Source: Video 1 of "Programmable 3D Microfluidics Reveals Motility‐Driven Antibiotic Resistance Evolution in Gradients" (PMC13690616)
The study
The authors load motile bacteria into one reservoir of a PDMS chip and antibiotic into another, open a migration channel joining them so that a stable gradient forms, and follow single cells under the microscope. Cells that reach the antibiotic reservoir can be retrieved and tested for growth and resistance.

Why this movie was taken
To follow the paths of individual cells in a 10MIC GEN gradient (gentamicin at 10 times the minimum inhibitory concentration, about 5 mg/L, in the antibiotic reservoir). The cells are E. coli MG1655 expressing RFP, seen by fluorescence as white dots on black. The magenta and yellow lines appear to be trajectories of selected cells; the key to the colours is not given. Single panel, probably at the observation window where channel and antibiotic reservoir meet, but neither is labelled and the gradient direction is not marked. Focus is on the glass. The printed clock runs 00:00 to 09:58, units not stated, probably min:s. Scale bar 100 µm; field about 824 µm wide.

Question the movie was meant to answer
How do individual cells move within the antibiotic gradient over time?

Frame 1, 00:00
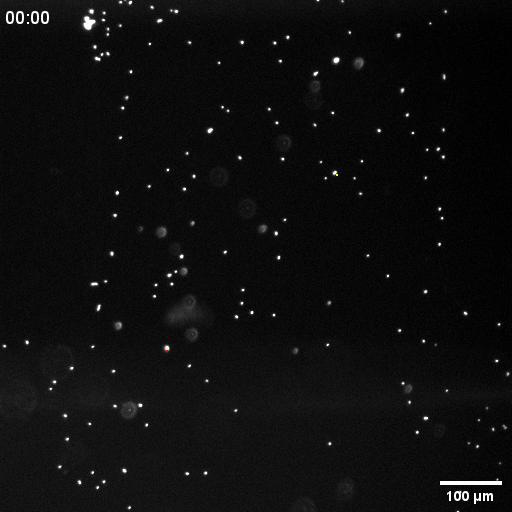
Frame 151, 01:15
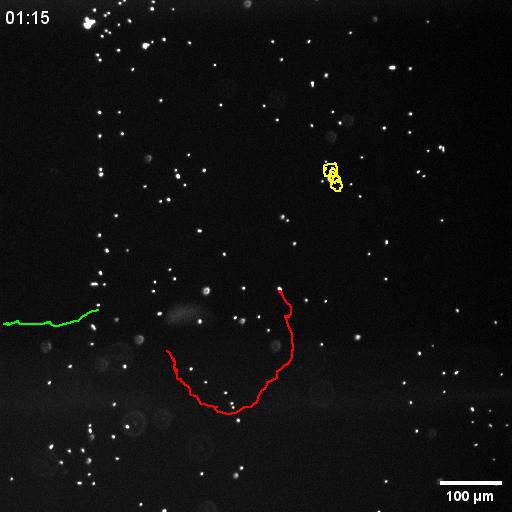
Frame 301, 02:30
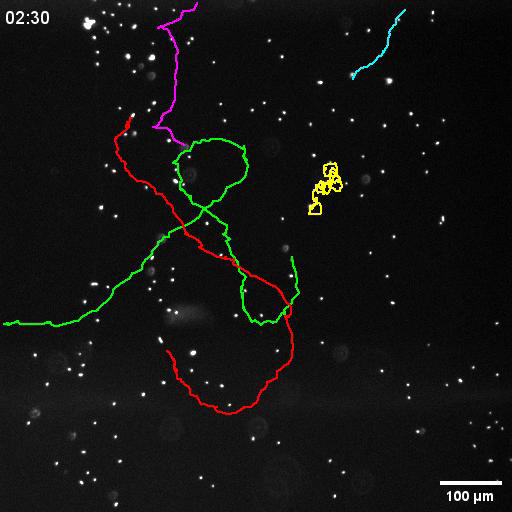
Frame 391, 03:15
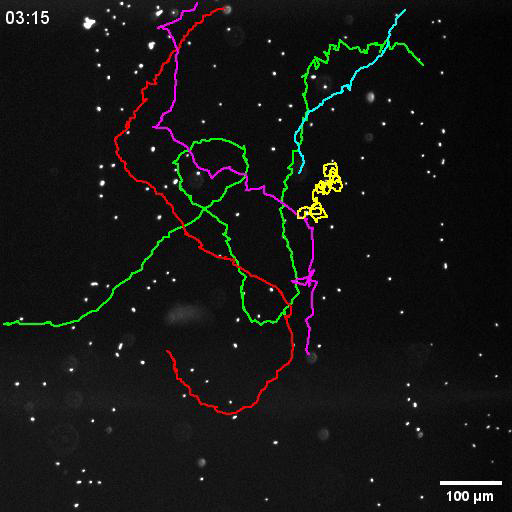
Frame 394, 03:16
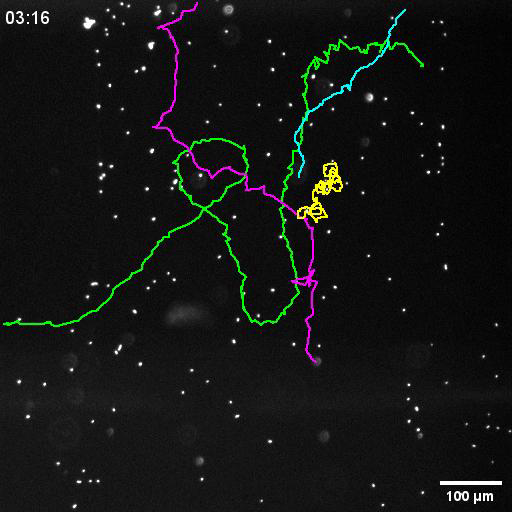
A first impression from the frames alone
Prolonged looping arranged as stations joined by short hops. Frames: the circler's path is not one smooth smear. It forms successive knots of loops, with slips of about 20-60 µm between them (about 02:00-02:30, 05:08-05:15, 07:42-08:09 and after 09:24), mostly toward the chamber. Knowledge: surface circling predicts loops that drift. Inference: long dwells broken by hops would fit rare tumbles or brief lift-offs in a cell with low tumble bias, and the consistent hop direction could be chance, chemical bias or side-wall asymmetry. The notes report the slips but not the dwell-and-hop pattern.

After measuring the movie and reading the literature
Circling bacterium drifts in fits and starts
One slow bacterium circled on the glass for ten minutes while its circles shifted unevenly, mostly towards the antibiotic side, and measurements could not show that it truly alternated between stopping places and hops.

The tests that would settle this claim come first, because they are missing or came out weak. There is no movie without a gradient, with a reversed gradient or with tumble mutants. Focus could not be compared, since only 15 frames of the cell were free of the overlay. The movie is too coarse in time to see tumbles. My own test for stations finds only 22-30% of artificial hopping cells. The cause of the shifts is therefore untested.

What is seen concerns one cell. Retracked under the overlay, it makes about 17 net turns in 598 s, with a 30-s period, a radius near 10 µm and a speed near 2 µm/s. Most candidate circlers in the field, 49 of 53, turn the same way, as expected when flagella and body counter-rotate beside a wall.

Its progress is uneven. Six larger shifts of the loop centre, 19 to 47 µm, are separated by quieter spells; four run mainly towards the antibiotic reservoir, one is sideways and one diagonal. The first reader's four slips are all there, but the direction is less consistent than claimed. Passive cells barely drift, so flow is not the reason. A passing cell makes one slip, near 07:50, slightly less certain.

Are these stations and hops? Measured turn by turn, the centre moves by 2 to 36 µm with no gap between small and large moves. Shuffling the cell's own steps gives equally sharp jumps (p 0.26). Quiet time is the exception: 23% against about 12-13% in shuffles (p 0.013-0.035, uncorrected). Among 20 other circlers, 4, 4 and 2 pass the three metrics, somewhat more than chance. That speaks against the simplest noise model, though unverified links between cells could produce it. Hopping is neither shown nor excluded.

The cell's 199 µm net drift is larger than its shuffles usually give (p about 0.02). The population does not share it: 28 of 53 circlers and half of 189 movers go that way, in line with the paper's random migration.

The source paper lists a cell staying in the channel for ten minutes, this one by elimination, without describing loops in the text read. Its figure images could not be opened. The nearest known work, PMC12442700, already describes E. coli circling at a surface between tumbles. What remains is one long example with uneven drift, and no new behaviour established.

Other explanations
1. True dwell-and-hop from rare tumbles or brief lift-off in a low-tumble cell, about 20-25%. For: excess quiet time, and little net turning in some shifts (470-488 s: 0.07 turn). Against: no excess sharpness; the 234-271 and 297-327 s shifts contain 0.8-0.9 turn. Tests that could not be run: tumble detection (native sampling 0.5 s) and lift-off by focus (only 15 clean frames, 3 in hops).
2. Chemical bias towards the reservoir, 5% (can coexist with either pattern). For: this cell's net drift (p about 0.02). Against: 28 of 53 circlers and 95 of 189 movers drift +y; means 0.19 ± 0.17 and 0.10 ± 0.16 µm/s. Test needed but absent: the same chip with no or reversed gradient.
3. Flow or stage drift, under 3%: 159 passive cells average 0.035 ± 0.023 µm/s in y, the circler about 0.34.
4. Identity swap at a hop, under 10%. The cell is followed by eye through the hops at about 01:46-02:10 and 05:00-05:30. At 07:45-07:55 a faster cell passes close by and the trail partly hides both, so a swap there is unlikely but not excluded.

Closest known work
Nearest: PMC12442700 (passages opened), E. coli circling at a surface until the next tumble; residence and surface diffusivity depend on tumble bias, and low-bias cells can stay beyond the roughly 207 s recorded. Same: circling broken by tumbles gives centre displacement. Left as new: only a ten-minute single-cell path in a gentamicin gradient; no new behaviour is shown.
PMC8012381 (passages opened): Salmonella near surfaces as chiral active particles with speed and heading noise, large variation between individuals, no bias towards host cells. Same framework as my null; different species.
PMC11402855 (passages opened): E. coli circling near a surface with population drift in a Ni repellent gradient. Differs: a true chemoeffector and short tracks.
PMC4438609 (not opened, abstract seen): surface slip sets circling sense and curvature.

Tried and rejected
Two trackers captured by other cells. Windows of 20, 30 and 40 s and four shuffle blocks: mostly the same outcome; centre-speed cv is significant at 20 s (p 0.005 for small blocks), where the window is shorter than a loop and circling leaks through, and not at 30 or 40 s. Drift-matched shuffles. Focus test: too few frames. Station test on 20 other circlers, with positive and negative synthetic controls: power 22-30%, false positives 3-7%. The two longest other tracks (277 and 265 s) have very high largest/median ratios (8.1 and 6.0, p below 0.01); I did not check them for identity swaps, so they count against a simple null but are not evidence of hopping. No no-gradient or mutant control movie exists among those supplied.

